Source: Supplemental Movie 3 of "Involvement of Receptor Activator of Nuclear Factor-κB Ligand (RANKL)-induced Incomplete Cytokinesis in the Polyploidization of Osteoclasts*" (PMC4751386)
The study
The authors culture bone marrow-derived macrophages from mice carrying the Fucci cell cycle reporter, add the osteoclast differentiation factor RANKL, and study how cell cycle and ploidy change as osteoclasts form.

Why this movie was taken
To follow individual living cells after RANKL. Cells from Fucci double-transgenic mice were in a glass-bottom dish with RANKL (150 ng/ml) and M-CSF (60 ng/ml) at 37 °C. One panel overlays phase contrast (grey) with fluorescence: red nuclei (mKO2-Cdt1) are in G0/G1, green nuclei (mAG-geminin) in S/G2/M. Widefield microscope, 20× objective, images every 5 min; 240 frames. Whether every time point was kept, and the start time after RANKL, are not stated. No clock or scale bar is visible in the first and last frames. According to the caption, a yellow arrow marks the followed cell.

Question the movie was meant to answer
What happens to the marked cell, its nuclei and its cell cycle colours over time under RANKL?

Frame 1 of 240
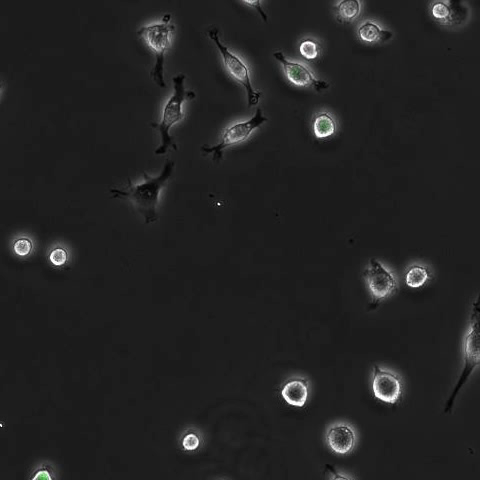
These are bone marrow-derived macrophages, the precursors that fuse into multinucleated, bone-resorbing osteoclasts. M-CSF keeps them alive and dividing, while RANKL acts through RANK, NF-κB and NFATc1 to switch on osteoclast and fusion genes. The Fucci reporters follow the cycle through protein destruction: mKO2-Cdt1 builds up in G0/G1 and is degraded in S phase, whereas mAG-geminin builds up through S/G2/M and is cleared by APC/C at the end of mitosis. Fusion adds nuclei without DNA replication, but a nucleus could also gain ploidy, or a cell a second nucleus, if division fails; following one cell can separate these routes.

At this point the population looks like unfused precursors. The cells are sparse and mostly separate, and none is clearly multinucleated. Some are spindle-shaped, gripping the glass with thin, spread ends; others are round and refractile, so probably weakly attached, though rounding alone does not show mitosis. Geminin marks three cells as cycling: a spindle-shaped one, a rounded neighbour and one cut off by the field edge. No cell shows clear Cdt1 signal. The unlabelled majority may be in early G1, before Cdt1 accumulates, or may express too little reporter to detect. No arrow yet identifies the followed cell.

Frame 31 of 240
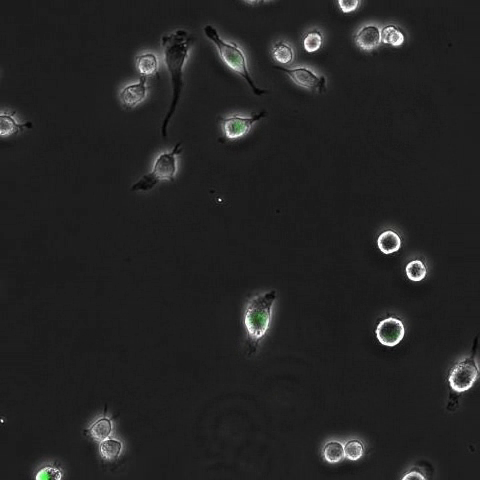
The precursors are still proliferating: some finish division while others enter S phase. The geminin-positive spindle cell divided into two small daughters that lost the signal, as expected when APC/C destroys geminin late in mitosis. One daughter has already spread into a spindle. Its rounded geminin-positive neighbour behaves differently: it loses visible geminin within one sample while still a single cell, and only becomes a pair about 17 frames later. Its reporter probably fell below detection, although exit from the cycle without division cannot be excluded. Near the bottom edge, a rounded cell without visible geminin also became a pair. The earlier idea that unlabelled cells are in early G1 therefore cannot cover them all, since an unlabelled round cell may be about to divide. A spread cell in the upper left group rounded up and divided too.

Meanwhile, geminin rose in two spindle cells and two initially round cells, one of which then flattened and crawled away, so its rounding was not mitosis.

Two small cells at lower left migrated into contact and remain separate; I see no fusion. Cdt1 is at most a faint trace in one small round cell, so there is no clear G1 arrest yet.

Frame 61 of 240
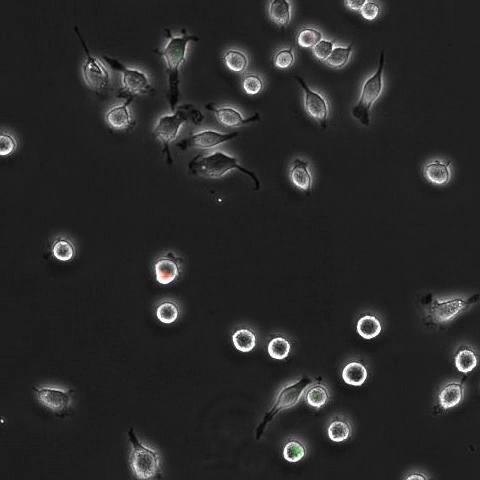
The precursors go through a burst of division, and the followed cell now identifies itself. A small round cell with strong Cdt1 enters from the side, crawls inward, then slows and is marked by the arrow. Cdt1 with no visible geminin places it in G0/G1, but cannot separate a pause from permanent arrest. Its signal is weaker at the end, too briefly to call S-phase entry. A round neighbour has come close, without visible fusion.

The two upper geminin-positive cells, the central one and the rounded one nearby each became separate daughters without geminin, consistent with APC/C activity and completed cytokinesis. The central cell stayed round and geminin-positive for several samples first, so its rounding probably began before mitosis.

One daughter of the bottom-edge pair has regained geminin without visible Cdt1 while its sister has not: sisters re-enter S phase at different times, and a short G1 can escape the Cdt1 reporter.

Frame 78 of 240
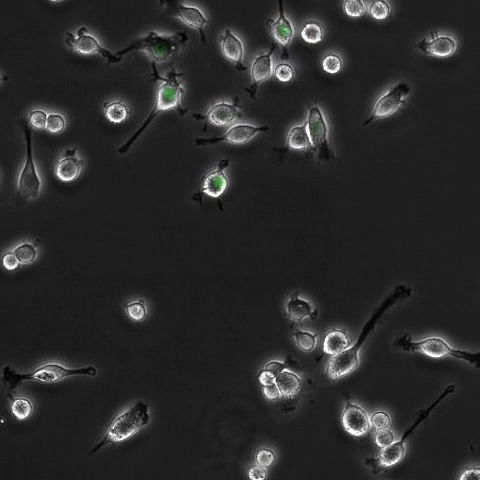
The followed cell crosses from G1 into S phase, so its Cdt1-positive state was a pause and not a permanent arrest. While it is round, its Cdt1 signal gives way to overlap with geminin, and then to geminin alone. This order fits APC/C-Cdh1 switching off, which lets geminin accumulate, while SCF-Skp2 destroys the Cdt1 reporter. The earlier dimming of Cdt1 was probably the start of this switch. By position, the cell is most likely the geminin-positive one that has since respread with a long tail in the upper group, though no arrow confirms this. RANKL has therefore not yet stopped it cycling.

The round neighbour beside it split into two daughters, which moved apart, so that contact did not lead to fusion. The geminin-bright cell near the bottom also divided and its daughters lost geminin, and several round cells at lower right became pairs. Some of these daughters now cluster tightly, but clear boundaries remain between them, which argues for adhesion and not fusion. Other upper cells gain geminin, so the population is still expanding.

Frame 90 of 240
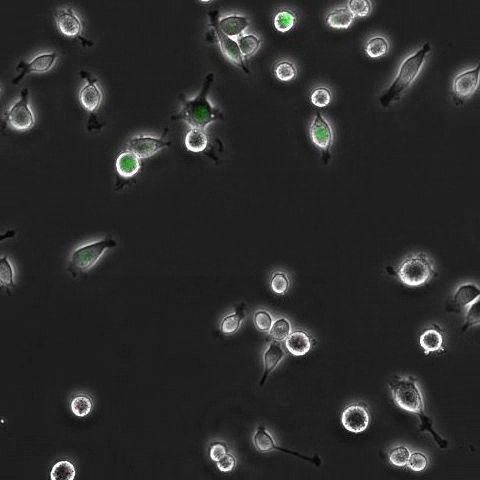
The followed cell stays in S/G2 and rounds up without yet showing that it has entered mitosis. The arrow returns to the long-tailed, geminin-positive cell of the upper group, supporting the earlier identification. It stays elongated among its neighbours while geminin persists, so APC/C is still off. It then abruptly withdraws its processes over one or two samples, and the spindle becomes a bright, geminin-rich round cell; the arrow is now absent, but the change can be followed in place. Geminin stays concentrated in a patch covering about a third of the round cell and has not spread evenly, as expected if the nuclear envelope is still intact. The rounding therefore probably reflects lost adhesion in S/G2; nuclear envelope breakdown and division would be needed to show mitosis. Steps between frames alternate between a shorter and a roughly twofold longer interval, so one time point in three appears to be missing, and S/G2 lasts longer than 5 min per frame would suggest.

Elsewhere, a spindle cell at mid-left gains faint geminin, and the upper right one brightens, so S-phase entry continues. Lower-right clusters loosen and re-form with boundaries intact, strengthening the case for transient contact without fusion.

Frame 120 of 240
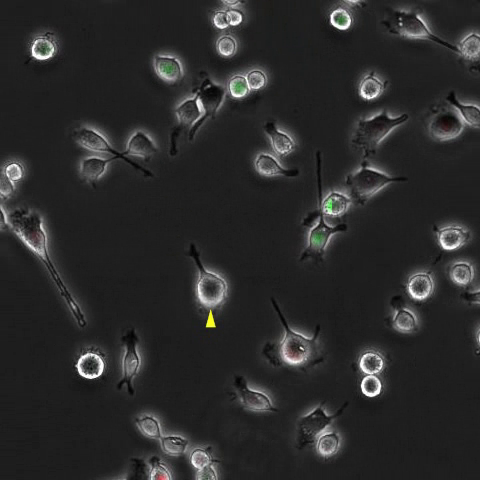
The followed cell completes mitotic exit but fails to complete cytokinesis. It first stays round with geminin confined to an off-centre nucleus for roughly two hours, so its rounding began well before mitosis. Geminin then spreads through the whole cell within one sample while its total hardly changes, which fits nuclear envelope breakdown. Two samples later the cell is two-lobed and geminin is gone, as expected when APC/C destroys it in anaphase. The two lobes last two samples, then the arrow marks one round cell larger than either lobe, which spreads and sends out a process. This suggests furrow regression rather than fusion between unrelated precursors. The two neighbours it touched are daughters of a geminin-positive cell that divided beside it, and every cell around it is accounted for before and after, so no daughter appears to have left. The cell should now hold two nuclei or one tetraploid nucleus, but neither is resolved, and it lacks both reporters, as in early G1.

Failure is not general: that neighbour, and an unlabelled round cell beside the former group, divided into daughters that separated. Several larger or well-spread cells now accumulate Cdt1 while others remain geminin-positive, suggesting longer G1 in part of the population, possibly a RANKL response.

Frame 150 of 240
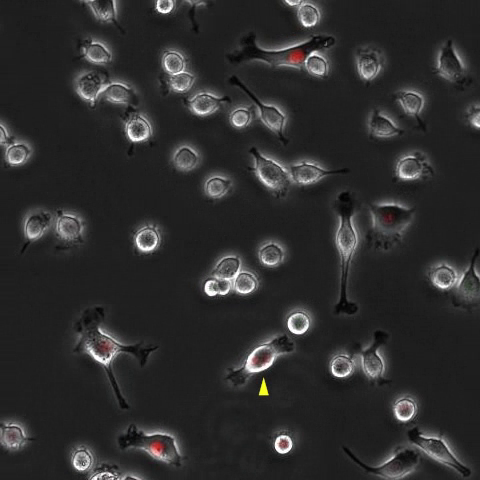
The followed cell settles into G1 as one undivided cell, consistent with cytokinesis failure followed by a new cycle. It first stays without either reporter, then accumulates Cdt1, as expected when SCF-Skp2 activity stays low after mitotic exit. The latest Cdt1 signal looks uneven, perhaps two adjoining nuclei, but a lobed tetraploid nucleus could look the same. The cell alternates between round and spindle shapes without geminin, so these roundings are probably adhesion and motility changes, not mitosis. It touches a Cdt1-positive neighbour and separates again, so I see no fusion.

Around it, two large, spread cells keep Cdt1 throughout, which strengthens the idea of a prolonged G1 or G0 in some cells, though not that RANKL causes it. Geminin-positive cells become scarce by the end; a small pair beside the central cluster probably arose from one of them. The balance is shifting toward G1, although migration through this small field could exaggerate it.

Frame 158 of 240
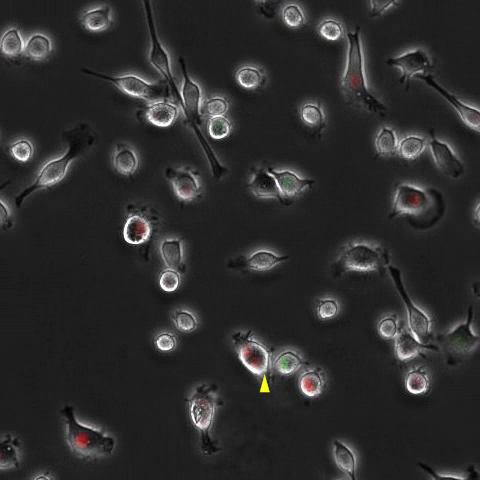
The followed cell remains in G1 and looks increasingly binucleate. Its Cdt1 signal brightens and repeatedly splits into two patches on either side of a darker zone, through both rounded and elongated shapes. Two nuclei sharing one cytoplasm would be expected to accumulate Cdt1 together, which fits failed cytokinesis better than a single tetraploid nucleus. A deeply lobed nucleus remains possible, since no nuclear outlines are resolved. Geminin stays undetectable, so this cell has not re-entered S phase.

A tailed neighbour gains geminin as it approaches, then rounds up beside the followed cell, while a second round neighbour becomes strongly Cdt1-positive. The three now lie close together at different cycle stages, yet boundaries persist between them, so this is contact without visible fusion.

Proliferation has not ended: the round cell that was just above the followed cell became a pair, and faint geminin reappears in a few other cells. This tempers the earlier suggestion of a population shift toward G1, although the large, spread Cdt1-positive cells still hold their signal.

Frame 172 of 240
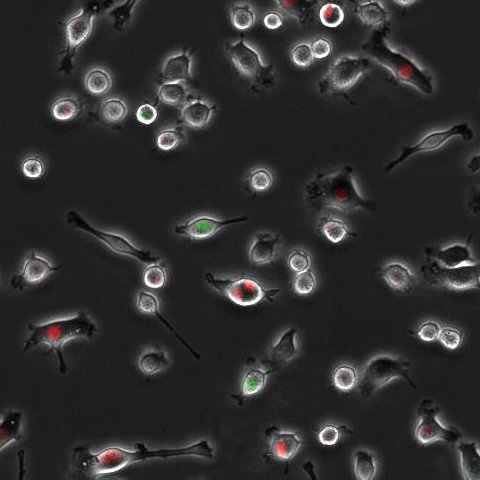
The followed cell stays in G1, and the case for two nuclei sharing one cytoplasm strengthens. It rounds, extends a process and rounds again, then, unmarked but traceable by position, stretches into a spindle with two Cdt1 patches more clearly apart. Both patches carry Cdt1 without geminin, so the probable nuclei are keeping the same cycle phase, as expected in shared cytoplasm. A lobed nucleus is now less likely but not excluded.

The geminin-positive neighbour respreads, touches the cell for several samples, then moves off undivided and still geminin-positive. Its earlier rounding was therefore not mitosis, and prolonged contact did not lead to visible fusion.

Near the right edge, a spread geminin-positive cell rounds up and becomes two daughters without geminin, so normal cytokinesis continues. A central spindle cell gains geminin, probably progressing through S/G2. Meanwhile more cells show strong Cdt1, several of them large and spread, restoring some support for a G1 shift, though some entered from the edges.

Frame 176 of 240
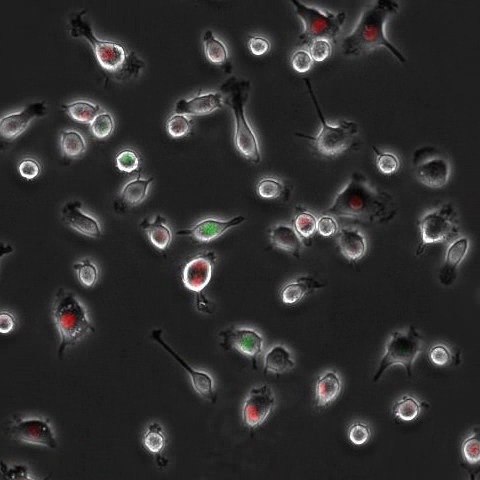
The followed cell remains in G1, and its probable two nuclei travel together as it changes shape. The cell pulls in its spindle ends, rounds up, then elongates along a new axis with a short tail. Its two Cdt1 patches turn with it, from side by side to end to end, still parted by a darker zone. Such repositioning fits two nuclei carried by one cytoskeleton, although a lobed nucleus could turn the same way. With no geminin, this rounding again reflects adhesion changes and not mitosis.

The central spindle cell barely moves and keeps its geminin, so it is still in S/G2, while the rounded geminin-positive neighbour crawls clear of its group undivided. A small, weakly Cdt1-positive cell slips between the followed cell and the central spindle cell without visible fusion.

One large Cdt1-positive cell rounds and leaves across the lower edge as another enters from above, so counts of G1 cells here partly reflect migration.

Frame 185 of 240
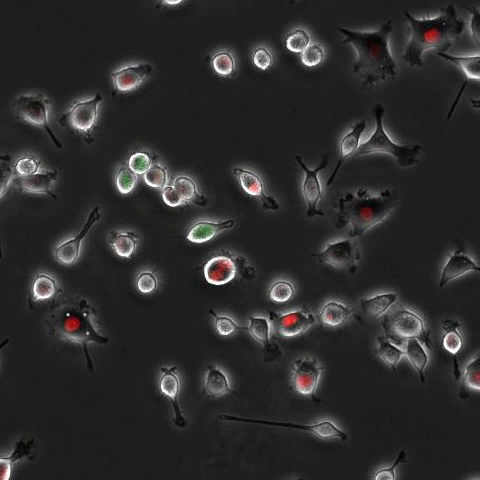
The followed cell stays in G1, with strong Cdt1 and no geminin, while its shape keeps cycling between compact and stretched. Its two Cdt1 patches draw apart along a spindle, merge into one compact signal as the body contracts around a tail, then part again in the rounded cell. Two nuclei passing over one another could do this, but so could a folding lobed nucleus, so binucleation remains likely but unproven.

Below it, a spread geminin-positive cell rounds up and becomes two small daughters without geminin, which later move apart and spread, so mitotic exit and cytokinesis still work in its neighbours. A spread, faintly geminin-positive cell at lower right probably divides too.

The central geminin-positive cell withdraws one process but has not divided. At upper left, a second cell gains geminin and settles against the round geminin-positive one; they converged, so they are not new daughters. The cells clustering there keep their boundaries, showing contact without visible fusion.

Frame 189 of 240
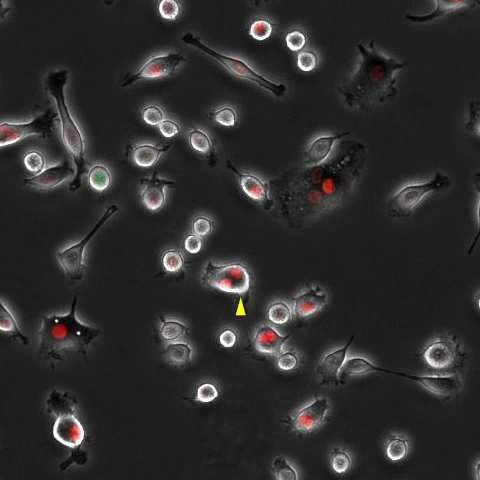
The culture now shows its first convincing sign of cell fusion, and it involves a neighbour and not the followed cell. A large, spread cell above and to the right of it has one Cdt1-positive nucleus and touches a precursor below. That precursor is soon lost as a separate cell while the large cell spreads widely, and a second, dimmer nucleus appears. A small round cell then lies over its cytoplasm and disappears as a third nucleus appears. No division precedes this, so fusion is the best explanation, though membrane merger is not resolved. The dimmer nuclei are probably importing Cdt1 from the shared cytoplasm.

The followed cell stays in G1. Its two Cdt1 patches are now separate, rounded bodies that keep apart as it respreads, so binucleation is very likely and a lobed nucleus unlikely.

The central geminin-positive cell rounds up and divides into two daughters without geminin; one of the upper-left pair does the same. Fusion and normal division thus coexist in neighbouring cells.

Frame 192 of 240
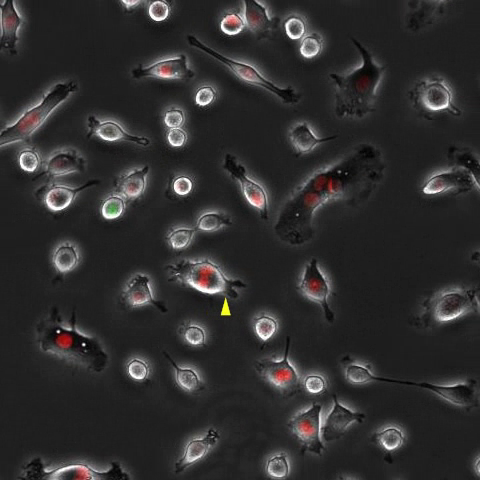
The new multinucleated cell is now behaving as a single unit, which strengthens the case for fusion. It draws its broad, thin cytoplasm into a curved band, and its three nuclei shift together within it. The originally bright nucleus now stands out less from the two dimmer ones, as expected if all three draw Cdt1 from one cytoplasm, although a change in focus could contribute. It is still selective: the precursor overlapping its upper edge and the spindle cell touching its side both come away intact, so contact alone is not enough for fusion.

The followed cell extends ruffled protrusions at both ends while staying in G1. Its two Cdt1-positive bodies move from apart to closely apposed, consistent with two nuclei repositioned by the cytoskeleton, without geminin or a fusion partner.

Nearby, the central cell's daughters begin to spread while still joined by a thin strand, probably a late cytokinetic bridge. The rounded geminin-positive cell stays in S/G2/M and merely touches a neighbour.

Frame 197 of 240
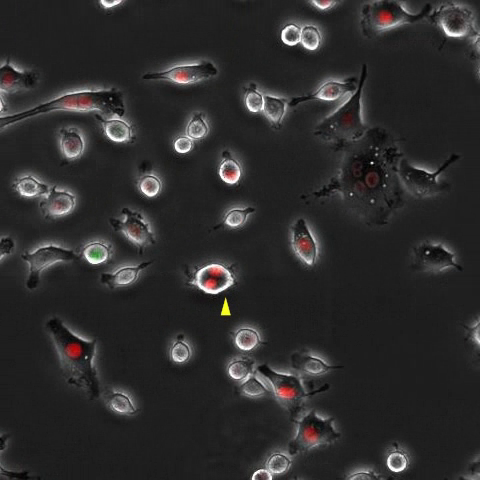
The fused cell flattens again, with its three nuclei still grouped in one cytoplasm. It contracts from a curved band, then spreads into a broad, ruffled sheet touching the Cdt1-positive cell above and another at its side; neither has visibly fused. Its nuclei lose Cdt1 signal together and look ring-like, as expected if they share one protein pool. Without geminin this is not evidence of S-phase entry; dilution in a larger cytoplasm or a focus change could explain it.

The followed cell withdraws its ruffles and rounds up, still in G1. Its two Cdt1-positive bodies stay apart across a dark zone, supporting binucleation.

The central cell's daughters crawl apart, drawing out their bridge until it disappears, so abscission is probably complete; their parent thus divided fully where the followed cell did not. At upper left, a long spindle cell now shows two adjoining Cdt1-positive bodies, so it is probably binucleate too, of unseen origin. A round cell beside it gains faint geminin, probably entering S phase.

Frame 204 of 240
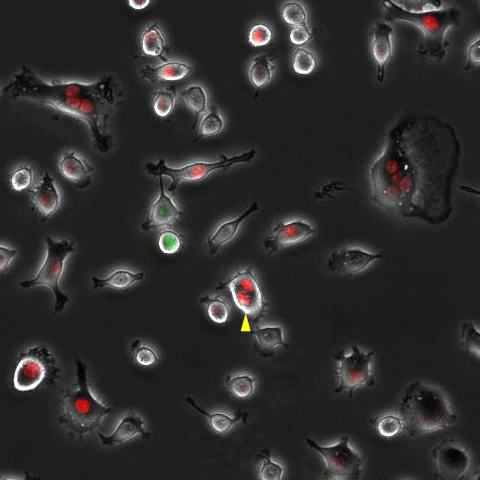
Fusion now spreads to a second cell and enlarges the first, and both new partners carry Cdt1, so cells in G0/G1 can fuse. At upper left, a mononucleate Cdt1-positive cell lies against the probable binucleate cell; their boundary then disappears and one cell holds three nuclei, without any division. The large fused cell apparently absorbs the Cdt1-positive cell above it: that neighbour is lost as a long extension forms there, and the nuclei now number about four. It then polarises, with nuclei clustered behind a broad, fan-shaped lamella, probably driven by actin. Its nuclei regain Cdt1 signal, which argues that their earlier dimming was not S-phase entry.

The followed cell elongates with two distinct Cdt1-positive nuclei, still in G1. It comes close to or touches small neighbours without fusing.

The faintly geminin-positive cell crawls from the second fusing cell to the brighter geminin-positive one. It contacts that cell and a Cdt1-positive spindle but remains separate, so contact alone is again insufficient.

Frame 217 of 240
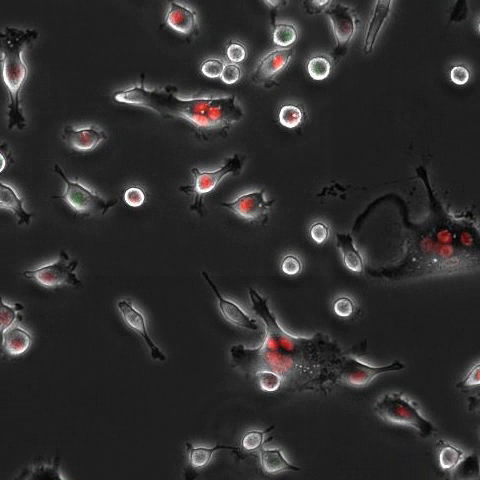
The followed cell becomes a fusing osteoclast precursor, so failed cytokinesis did not prevent fusion. Early in this interval a small, weakly Cdt1-positive neighbour presses against it and is lost as a separate cell, and a dim third nucleus appears beside the two bright ones. Over about half an hour that nucleus brightens roughly threefold while the two original nuclei dim somewhat, as expected when one cytoplasm shares its Cdt1; this is strong evidence for fusion. The now trinucleate cell, without geminin, then spreads onto a larger cell with one big, dimmer Cdt1-positive nucleus. Their boundary disappears, leaving the three brighter nuclei and the partner's pale one in one wide cytoplasm. The partner's own Cdt1-positive neighbour, joined to it by a long process, still has its own outline.

At lower left, a large Cdt1-positive cell gains a dim second nucleus just after a small, faintly Cdt1-positive spindle cell attaches to it and disappears, so this is probably another fusion; the larger round Cdt1-positive cell nearby stays separate and leaves the field. The upper trinucleate cell crawls ahead of a very long tail, then retracts it. The largest fused cell keeps at least four Cdt1-positive nuclei while its lamella thins and withdraws.

Meanwhile, the round, bright geminin-positive cell divides into two separate daughters without geminin, so proliferation continues among mononucleate cells.

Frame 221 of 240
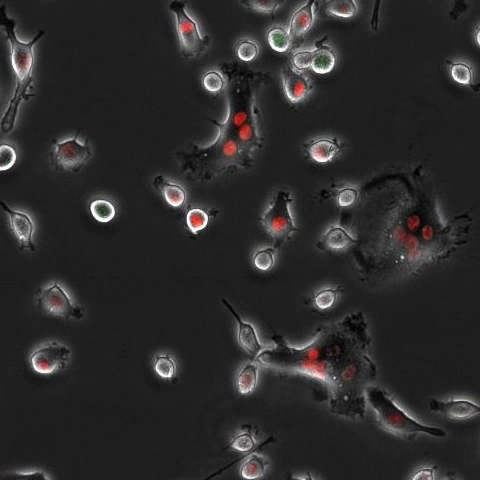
The followed cell's syncytium most likely enlarges by a third fusion, taking in the Cdt1-positive neighbour that had still looked separate. That neighbour's boundary and outer process disappear, and its nucleus ends up inside the shared, widely spread cytoplasm, dim and ring-like. The dimming fits dilution of its Cdt1 into a larger cell, although flattening could contribute. One of the two compact, brighter nuclei fades abruptly as it moves into thinner cytoplasm, which fits a change in thickness better than protein loss; without geminin this is not evidence of S phase. Counting the fusions, about five nuclei now share the cell, while a Cdt1-positive spindle touching its edge stays separate.

The upper trinucleate cell withdraws its tail and spreads broad lamellae at two ends, its nuclei moving into a loose row; it re-polarises without fusing. The largest cell rebuilds a wide sheet, and small precursors at its rim remain intact.

Geminin persists in several mononucleate cells. One tailed cell abruptly rounds up, but has not divided, so mitosis is unproven.

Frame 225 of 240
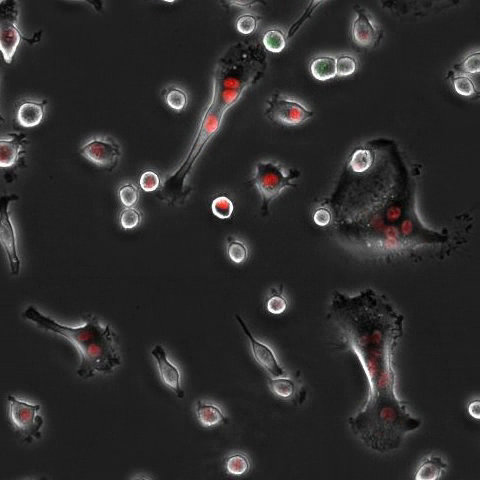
Fusion now dominates. The followed cell's syncytium most likely takes in the Cdt1-positive spindle that had been touching its edge: within one sample their boundary disappears, leaving the spindle's nucleus at the end of the shared cytoplasm. The two bright nuclei dim at the same time, fitting Cdt1 dilution or spreading out of focus, without geminin. The syncytium then draws into a dumbbell with roughly six nuclei strung along its length.

At lower left, two mononucleate Cdt1-positive cells approach, touch and become one cell with two nuclei, showing that binucleation can also arise by fusion between G0/G1 precursors.

The rounded geminin-positive cell at mid-left loses geminin and divides, so its rounding was mitotic. A round cell at the left edge becomes two-lobed, then one large round cell, possibly a second cytokinesis failure.

The upper trinucleate cell stretches out without fusing. A precursor at the largest cell's rim vanishes, but I see no added nucleus, so its fusion is unproven.

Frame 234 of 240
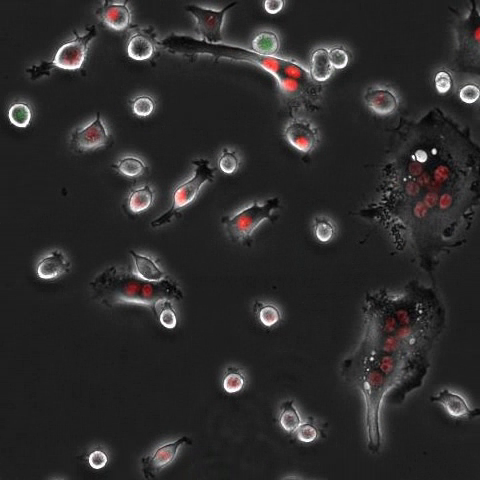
The largest syncytium probably keeps gaining nuclei, while the followed cell's syncytium consolidates. The large cell spreads into a ruffled sheet and now shows about seven or eight nuclei, all Cdt1-positive and without geminin. This suggests that the precursor lost at its rim had fused after all, although overlapping nuclei may also have fanned out. The round cell on top loses its outline, and a dim Cdt1-positive nucleus appears in the same place among bright granules, which favours fusion; the granules, later a few compact bodies, could also be remains of an engulfed dying cell.

The followed syncytium shortens from a dumbbell into one sheet with a tail, and its six dim, Cdt1-positive nuclei gather without visible fusion. The upper trinucleate cell withdraws its long tail and stretches along a new axis, so it re-polarises.

Two small unlabelled cells draw out a thin bridge that then disappears, probably completing abscission. One lands on the lower-left binucleate cell but stays separate. A round geminin-positive cell at the top loses its signal over several samples and becomes two-lobed, fitting mitotic exit, though its lobes have not separated.

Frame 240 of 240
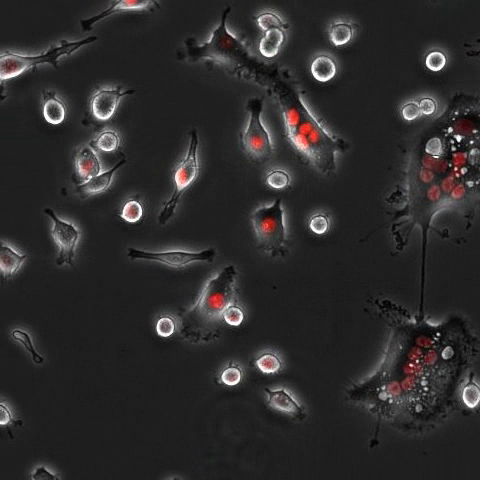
Fusion continues to the end of the movie, and the followed cell finishes as a multinucleated, osteoclast-like cell with about six nuclei. It pushes out a wide lamella, then spreads with its ring-like nuclei grouped, still weakly Cdt1-positive and without geminin. It contacts the largest syncytium, and their junction is drawn into a thin strand as they separate. Their cytoplasm may be continuous there, but no nuclei cross. Bright vesicles accumulate in both, possibly vacuoles or ingested debris.

The upper trinucleate cell probably gains a fourth nucleus after a faintly Cdt1-positive neighbour touches it and disappears; its tail also becomes indistinguishable from another Cdt1-positive cell, perhaps an early fusion. The largest syncytium appears to take in a spread cell with a large, dim Cdt1-positive nucleus.

The two-lobed cell at the top, which had lost geminin, becomes one large round cell again and stays single, with no daughter seen to leave, so cytokinesis probably fails there too. Another geminin-positive cell near the top becomes two-lobed only at the end, so mononucleate cells are still cycling. For the followed cell, the best-supported sequence is therefore cycling, failed cytokinesis, binucleate G1, then repeated fusion.

